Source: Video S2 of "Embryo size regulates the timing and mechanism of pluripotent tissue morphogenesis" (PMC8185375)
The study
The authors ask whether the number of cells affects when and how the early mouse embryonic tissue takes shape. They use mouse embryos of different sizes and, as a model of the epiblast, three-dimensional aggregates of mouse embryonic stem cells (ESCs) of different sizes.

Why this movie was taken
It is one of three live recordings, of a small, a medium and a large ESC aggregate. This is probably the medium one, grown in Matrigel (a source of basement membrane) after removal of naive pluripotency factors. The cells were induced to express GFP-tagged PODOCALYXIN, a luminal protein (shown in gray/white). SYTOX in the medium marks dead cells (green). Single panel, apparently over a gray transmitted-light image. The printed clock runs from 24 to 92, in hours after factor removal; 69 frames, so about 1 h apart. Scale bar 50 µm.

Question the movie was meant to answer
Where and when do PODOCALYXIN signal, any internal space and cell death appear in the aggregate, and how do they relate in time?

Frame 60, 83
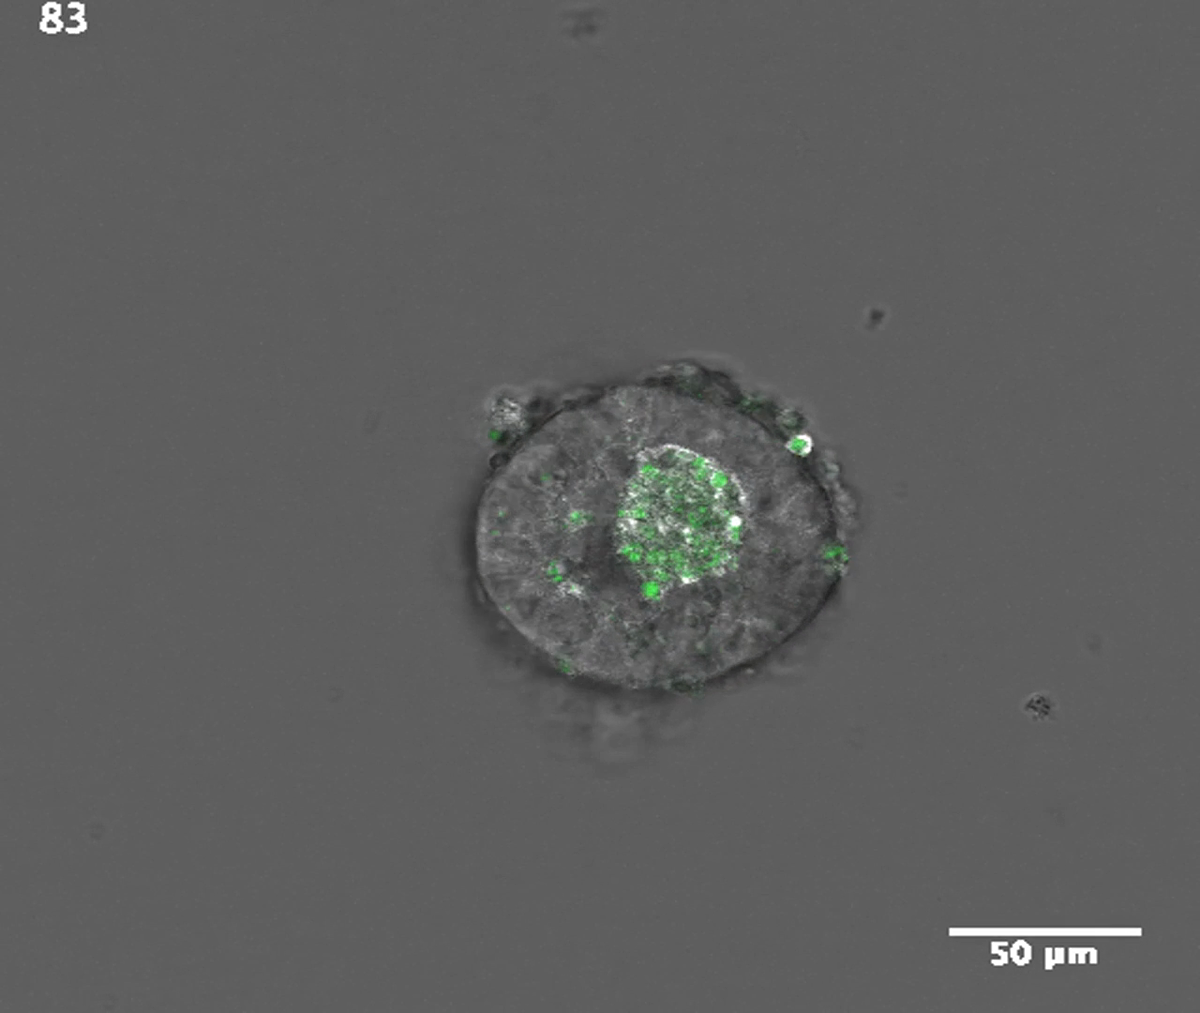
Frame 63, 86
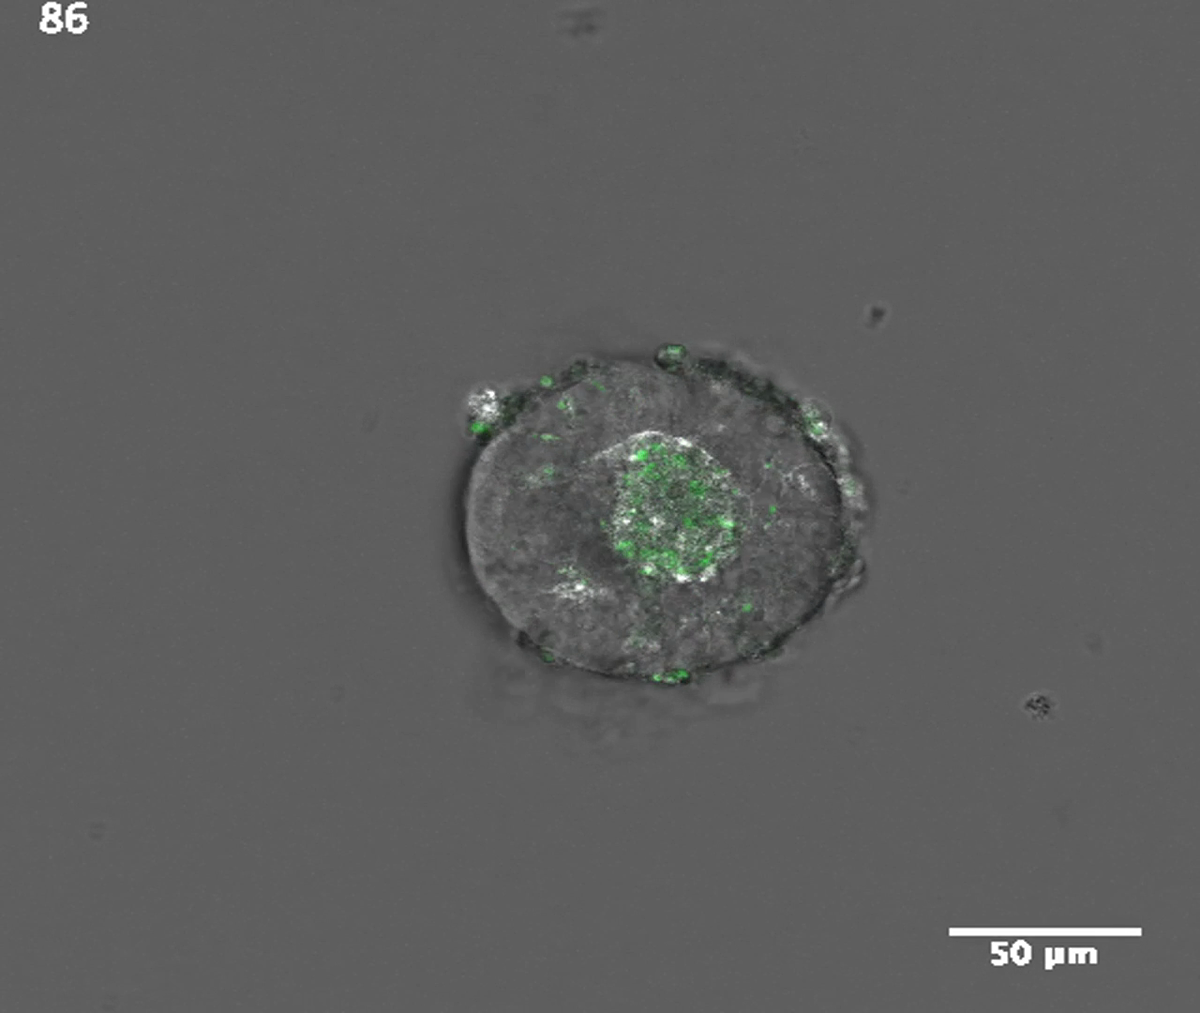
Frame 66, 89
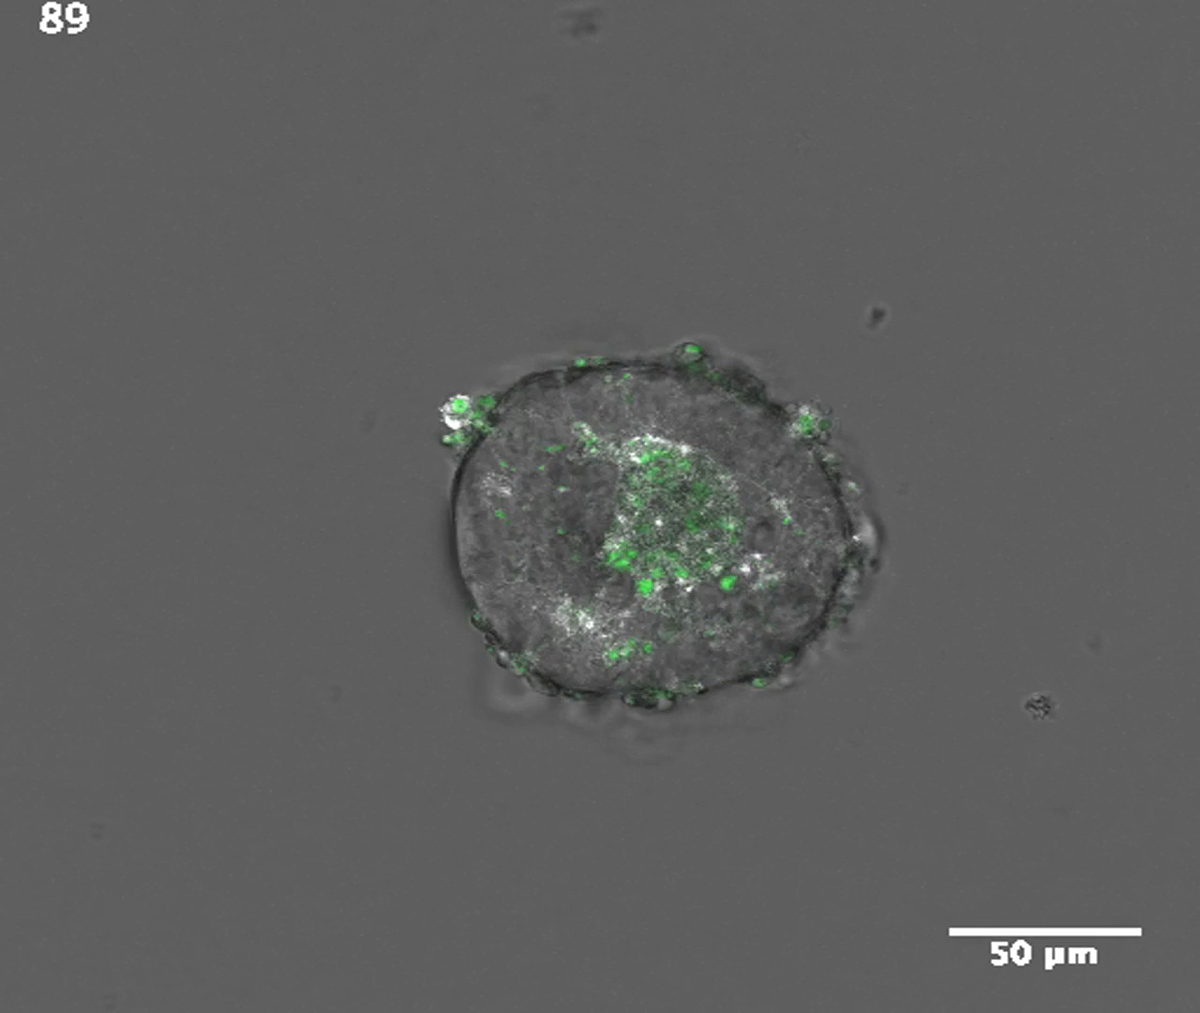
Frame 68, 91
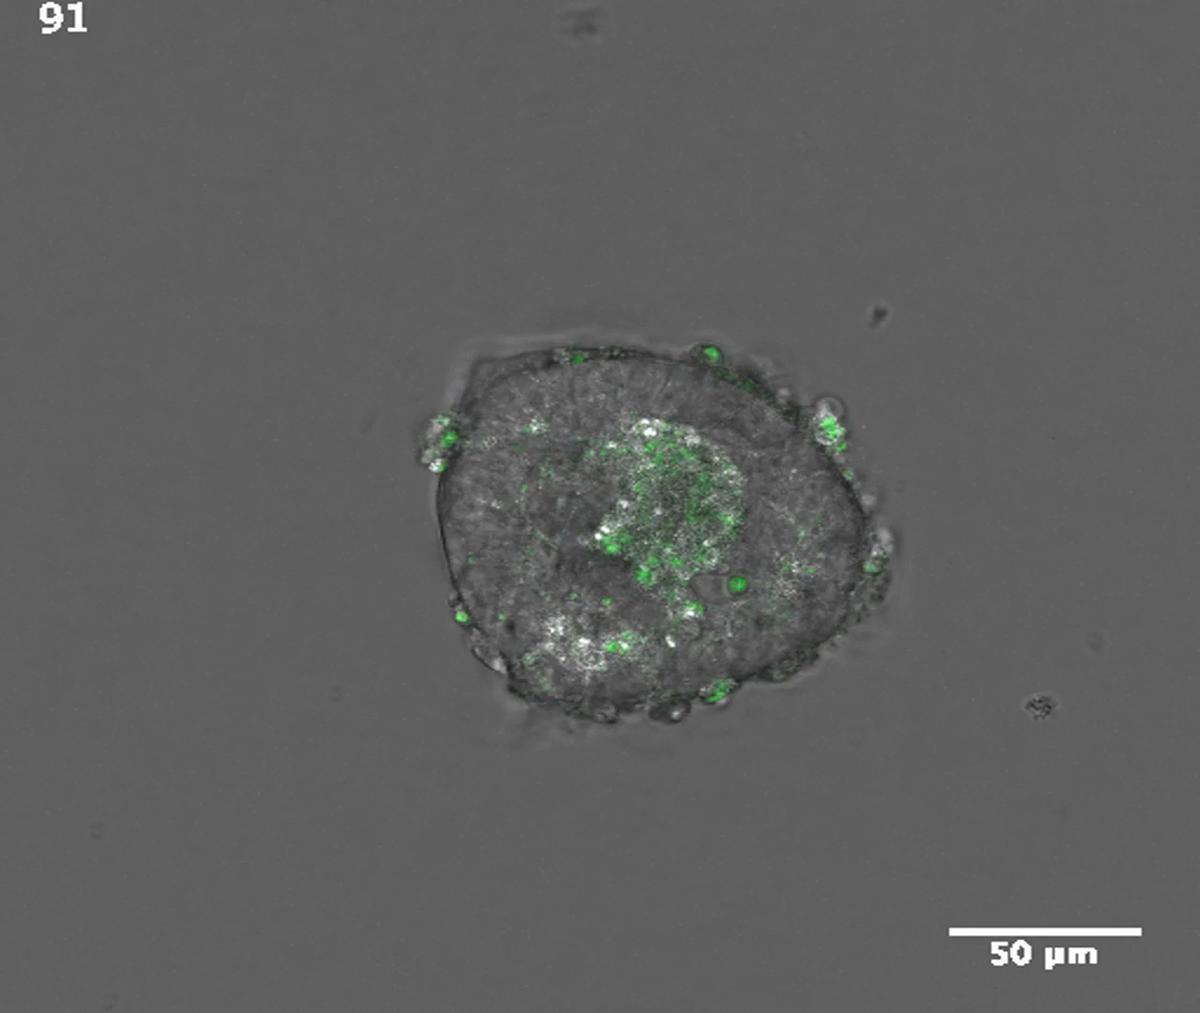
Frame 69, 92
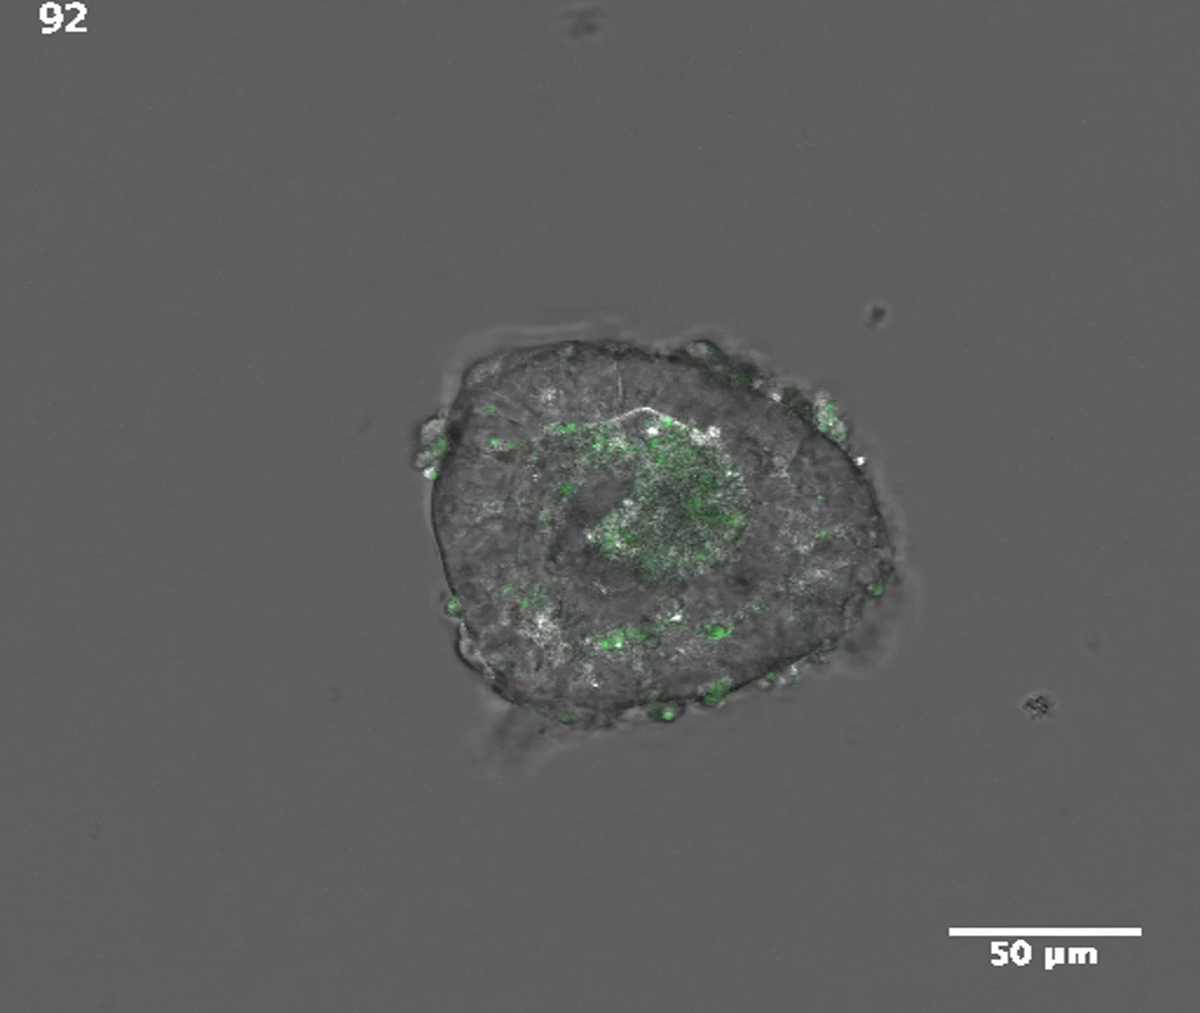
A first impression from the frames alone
The scattered late apical sites may be one second shell, set about one cell length inside the matrix. Frames: at 87–92 h the lower-left PODOCALYXIN patch, the SYTOX row below the compartment and the right-wall strand all lie roughly 15–20 µm inside the rim (my estimate from the sheets) and run roughly parallel to it. At 60 h the first luminal domains also lay about 15 µm inside the rim. Established: matrix contact can orient the apical side away from the matrix. Inference: the outer cells may set an apical surface about one cell height from the matrix, so a thickened wall begins a second inner surface instead of lengthening cells to the old lumen. The notes treat these features as unrelated branches, folds or dying cells. Not all are present in every frame, so the shell is a hypothesis.

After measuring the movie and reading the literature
Late inner-surface spots probably trace the expected lumen edge
Late in one movie, patches of a luminal protein and dead-cell debris lie about 15–20 µm inside the edge of the stem-cell ball, but the authors' own figure draws the edge of a single cavity there, and the measurements do not show a second, separate shell.

The first reader proposed that late PODOCALYXIN and SYTOX sites in the wall form a second inner shell, one cell length from the matrix. The decisive test cannot be run: there is no membrane or polarity label, and only one section per time. What can be tested gives weak support. Against random placement of the same objects, the sites concentrate at 12–20 µm from the rim in 2 of 6 late frames (67 and 68), while artificial shells were found in 8 of 8 trials. Only 72 of 144 angular sectors at frames 64–69 have their outermost signal at 12–24 µm.

The sites themselves are real. A lower-left patch appears at frame 64, nearly vanishes at 65 and is present at 66–69; a SYTOX row lies below the compartment; the right-wall strand comes and goes. The movie is stretched sideways by about 1.19. After correction the largest site lies about 15–21 µm from the rim in 5 of 6 frames, so the reader's estimate stands.

"Second" is the weakest word. The main compartment already meets its wall near this depth at the top and, roughly, the right, from 73 h. Median front depth is 19.5 µm before the sites appear and 17.2 µm afterwards, and does not increase with aggregate radius; the large aggregate behaves similarly. The left tissue was already 31 µm thick at 73 h, so no fresh thickening is needed to explain late sites there.

My reading, at about 60%, is that these are unfused parts of the ordinary lumen front of outer, matrix-touching cells, around inner cells that have not cleared. The source paper reports that outer cells polarise and form small lumens, while inner cells die and lumens fuse, and shows polarised outer cells around unpolarised inner ones. Supplementary Figure S3G shows this very aggregate, and the dotted lumen outline follows the supposed shell, on average 15.9 µm inside the rim but ranging from 7 to 22.

One discrepancy with the paper remains. Their outline encloses about 4,500 µm², the signal-filled compartment about 1,500 µm², and the area between looks cellular. A single open cavity is not shown in this plane; unfused lumens, or scattered dying cells with no common depth, would look the same. Depths and positions are seen in one medium aggregate; the cause is inferred. What is left as new is small.

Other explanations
1. Unrelated branches, folds or dying cells with no common depth (about 22%). For: random placement explains 4 of 6 late frames; half of late sectors are off the level; the strand is intermittent; at frame 66 automatic segmentation joins part of the lower patch to the compartment. Against: frames 67–68.
2. Changing optical section through one irregular lumen (about 11% alone, likely a contributor). For: the patch nearly vanishes at frame 65 and returns at 66; hourly image correlation is 0.39–0.54 at frames 64–69; a z-step of 2.5 µm was recorded but one image per time is shown. Against: the patch is present in 4 of 4 frames at 66–69.
3. True second shell begun because the wall thickened (about 7%). For: left tissue goes from 31 µm at 73 h to 40 µm at 91 h, and bottom from 22 to 29 µm; the largest objects at 67–68 lie 20–27 µm from the main compartment. Against: the left was already thick at 73 h, front depth does not shift to a new level, and 0 of 2 other movies shows it.
Display brightness scaling is not the cause: background is 94 at all seven sampled frames 60–69. The sideways stretch is a real artefact that alters distances but does not create the sites.

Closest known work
Nearest: PMC8185375 (source, opened): the same aggregate, with the outline drawn at this level, and outer-cell polarisation with several small lumens that fuse. Left as new: only a depth measurement in one aggregate and the remark that the outlined area is not visibly open.
PMC3991392 (opened): matrix polarises ESCs with the apical side towards the centre; citing Coucouvanis and Martin 1995 it notes that embryoid-body cavities first appear at the periphery. Differs: mainly small rosettes with a single lumen.
PMC12238380 (opened): epiblast spheres form more lumens with more starting cells, and these fuse by cell motion. Differs: in the passages read, no late set at fixed distance from matrix.
PMC9545526 (search abstract only): new apical domain inside an existing fly gut epithelium.

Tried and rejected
First rim mask included halo and debris, replaced by a traced dark rim. Two script runs returned nothing and were repaired. First randomisation ignored the stretch and lost most of the lumen at frames 66–69; its p values are not used, and none of its late frames clustered. Depth-bin profiles gave no stable isolated peak. Small-movie rim tracing failed on debris. My first impression that the large aggregate's front stays at 19–22 µm came from ten sampled frames; all 24 frames give 14.4–23.9 µm. Six literature searches found no late second shell in this system; a limited search.

